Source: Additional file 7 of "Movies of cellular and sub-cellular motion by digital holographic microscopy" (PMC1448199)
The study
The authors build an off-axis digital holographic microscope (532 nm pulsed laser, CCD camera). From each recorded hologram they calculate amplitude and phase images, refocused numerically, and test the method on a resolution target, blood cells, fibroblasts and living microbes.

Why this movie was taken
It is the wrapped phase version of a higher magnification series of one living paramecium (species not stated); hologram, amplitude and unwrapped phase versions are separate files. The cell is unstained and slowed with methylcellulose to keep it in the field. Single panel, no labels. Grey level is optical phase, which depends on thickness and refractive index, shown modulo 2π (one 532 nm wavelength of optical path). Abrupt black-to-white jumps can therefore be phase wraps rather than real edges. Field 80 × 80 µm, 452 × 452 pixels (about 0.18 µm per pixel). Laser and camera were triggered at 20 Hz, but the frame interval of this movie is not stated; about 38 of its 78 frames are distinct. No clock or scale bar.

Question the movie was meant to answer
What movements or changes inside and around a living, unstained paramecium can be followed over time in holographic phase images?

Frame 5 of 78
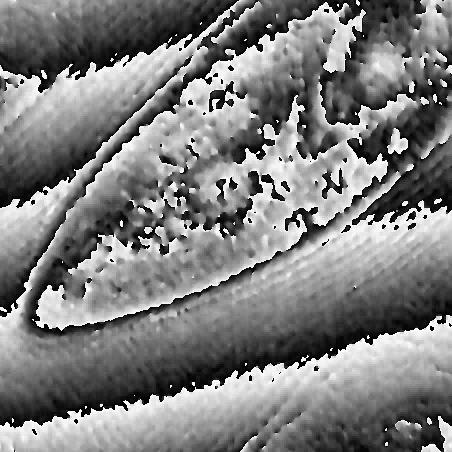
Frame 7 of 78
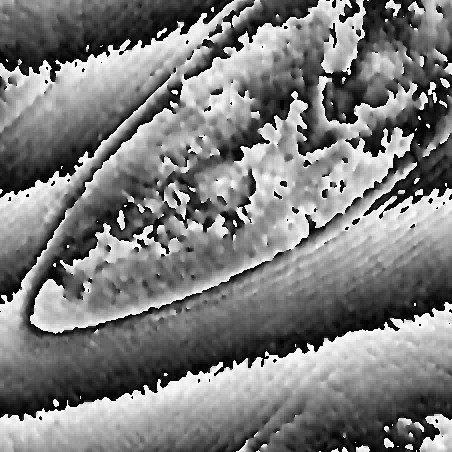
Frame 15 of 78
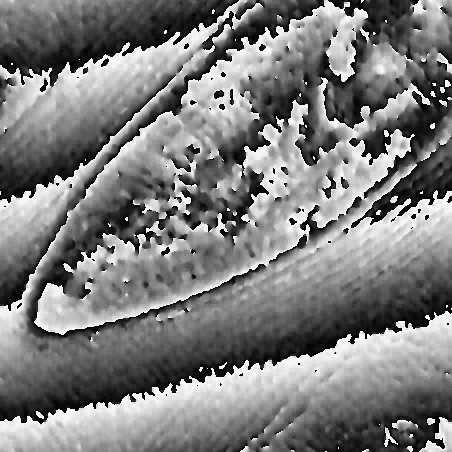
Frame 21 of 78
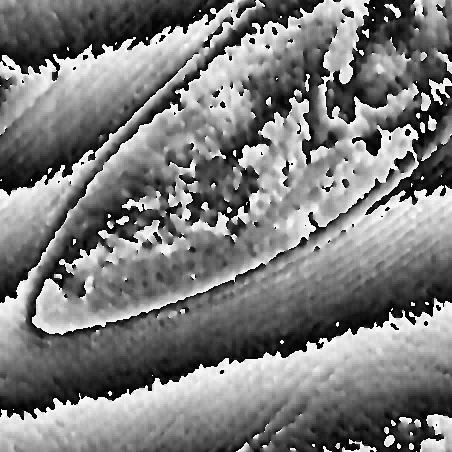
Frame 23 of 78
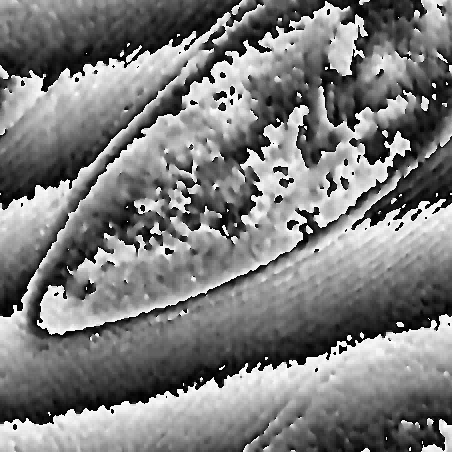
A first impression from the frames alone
The rise in optical path implies that cytoplasm replaced the lost water. Seen: the site ends close to the grey level of the surrounding cytoplasm, a rise of nearly 0.2 µm in optical path by the earlier note. Inference: if watery fluid left and the cell surface simply sank by the same amount, outside medium of similar index would take its place in the light path and the phase would hardly change. The rise therefore suggests that denser cytoplasm moved in and local thickness was largely kept. Phase can thus report how the cell redistributes mass during discharge, beyond vacuole size. Taking the body as a 9 µm sphere, about 380 µm³ would be replaced. Spread over the rest of the cell, the compensating loss could be too small to see in wrapped images.

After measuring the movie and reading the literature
Cell contents probably fill an emptied vacuole's place
In one event in one paramecium, light through the spot where a watery vacuole vanished became delayed by about 0.2 µm more and stayed so, as expected if denser cell material closed into at least part of the gap, although cell thickness was not measured.

A paramecium collects water in contractile vacuoles and empties them. In this recording one round body in mid-cell, about 10 µm wide, vanishes. The source paper already calls this the contractile vacuole shrinking as it pumps out water. The question is whether phase shows that cytoplasm took its place. The decisive tests, measured thickness and a total mass balance, could not be made.

The lasting rise is real in this one event. The sign was settled at the cell edge, where phase rises by about 7-12 rad going inward. Corrected for cell drift, and taken relative to the later frames, the deficit at the site was 2.5 rad at frame 1, 2.15 at frame 7 and about zero by frame 21, staying within about 0.25 rad to the end. This is about 0.2 µm. Sixty discs elsewhere in the cell changed by -0.01 ± 0.09 rad. Reconstructing the hologram at five focus distances gave steps of 2.0-2.4 rad, though with a faster fall. The amplitude movie shows no clear body.

The first reader also saw the site end close to its surroundings. I could not confirm that. My zero is set by the reference, the ring in the wrapped data is too incoherent, and the authors' unwrapped movie leaves the site 2-3 units short of its ring. That movie mis-wraps at the cell edge, so neither side is proved.

The interpretation stands in outline, as inference. Had the surface sunk by the full lost depth, medium of similar index would have replaced water and little would have changed. Filling by cytoplasm predicts a step like the one seen. Partial filling with a surface dip also fits. Such closing-in is what one would expect of a vacuole enclosed by fluid cytoplasm (established knowledge). Outflow to the outside is not seen.

Two details are weaker. The body did not behave as a shrinking uniform sphere: its radius fell from 4.9 to 3.0 µm by frame 11 while its central deficit hardly fell, so 380 µm³ is a guess. The balancing loss is untested: the rest of the cell fell by 0.07 rad, against 0.10 expected, but mainly before the rapid collapse and with continuing drift. A ring around the vacuole lost about 0.15 rad after frames 7-11, or 0.08 against all early frames, and a diffraction halo would explain it.

There is one event, in one cell, and no independent repeat. The measurement adds a number to a reported event, and I score it as modest.

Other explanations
1) Partial filling with a surface dip of a micrometre or more: not separable from the best explanation, about 40% and included within its 75%. The residual deficit in file 8 fits it.
2) Surface sinking by the full chord, medium replacing water: about 5%. Predicts almost no step if indices match; 2.2-2.5 rad was seen. If medium is much denser than vacuole fluid, this rival gains.
3) Wrap or sign error: about 3%. Phase changes gradually from rim to centre and through time, and the edge fixes the sign. File 8 mis-wraps near the edge: lower cell only 0.5-0.8 units from medium.
4) Refocusing artefact: about 4%. Similar step at z 110-150 µm, though its size and time course vary.
5) Vacuole moving away without emptying: about 5%. Centroid moves little until nearly gone and no matching deficit was seen elsewhere; axial movement is not excluded outright.
6) Fluid moved within the cell, not expelled: about 8%. Cytoplasm would still fill the site; outflow itself is not seen.
7) Measurable compensating loss: not established. Off-site interior fell 0.07 rad (post SD 0.027), mostly between frames 1 and 5, with later drift. Ring 33-50 px: -0.15 rad after frames 7-11 against control SD 0.044, but only -0.08 (SD 0.049) against all frames 1-7. A diffraction halo explains it as well.

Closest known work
Nearest: PMC1448199 (opened): same cell and event, named as the contractile vacuole shrinking and pumping out water. Left as new: the size and persistence of the phase step and the filling argument, from one event.
PMC6922317 (opened by keyword): refractive-index tomography following organelle dry mass fluxes in mammalian cells; same principle, no vacuole discharge in the passages read.
PMC13332306 (opened by keyword): Paramecium aquaporin of the contractile vacuole complex, tested in oocytes; no discharge imaging in the passages read.
PMC8703719 (opened by keyword): holography review; no match for paramecium or vacuole.
PMC13731103 (abstract opening only): contractile vacuole discharge in Vorticella by video.
PMC7262877 (abstract opening only): contractile vacuole expulsion in Dictyostelium with a fluorescent marker.
Eight literature searches found no phase account of cytoplasm replacing a discharged vacuole; older physiology is poorly covered.

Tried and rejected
First registration run gave no output and was rewritten. First hologram demodulation gave NaN, corrected. Chord fits at frames 3 and 5 were poor and not used. Absolute cell phase from file 8 was rejected because it mis-wraps at the edge, so its residual deficit at the site is reported but not decisive. Whole-cell mass balance was rejected as drift-limited: expected uniform loss 0.10 rad over the 1417 µm² measured, observed 0.07 rad with the wrong timing. Absolute phase of the ring was too incoherent to use. My first draft said the site ended level with its ring; withdrawn, because that zero comes from the choice of reference.

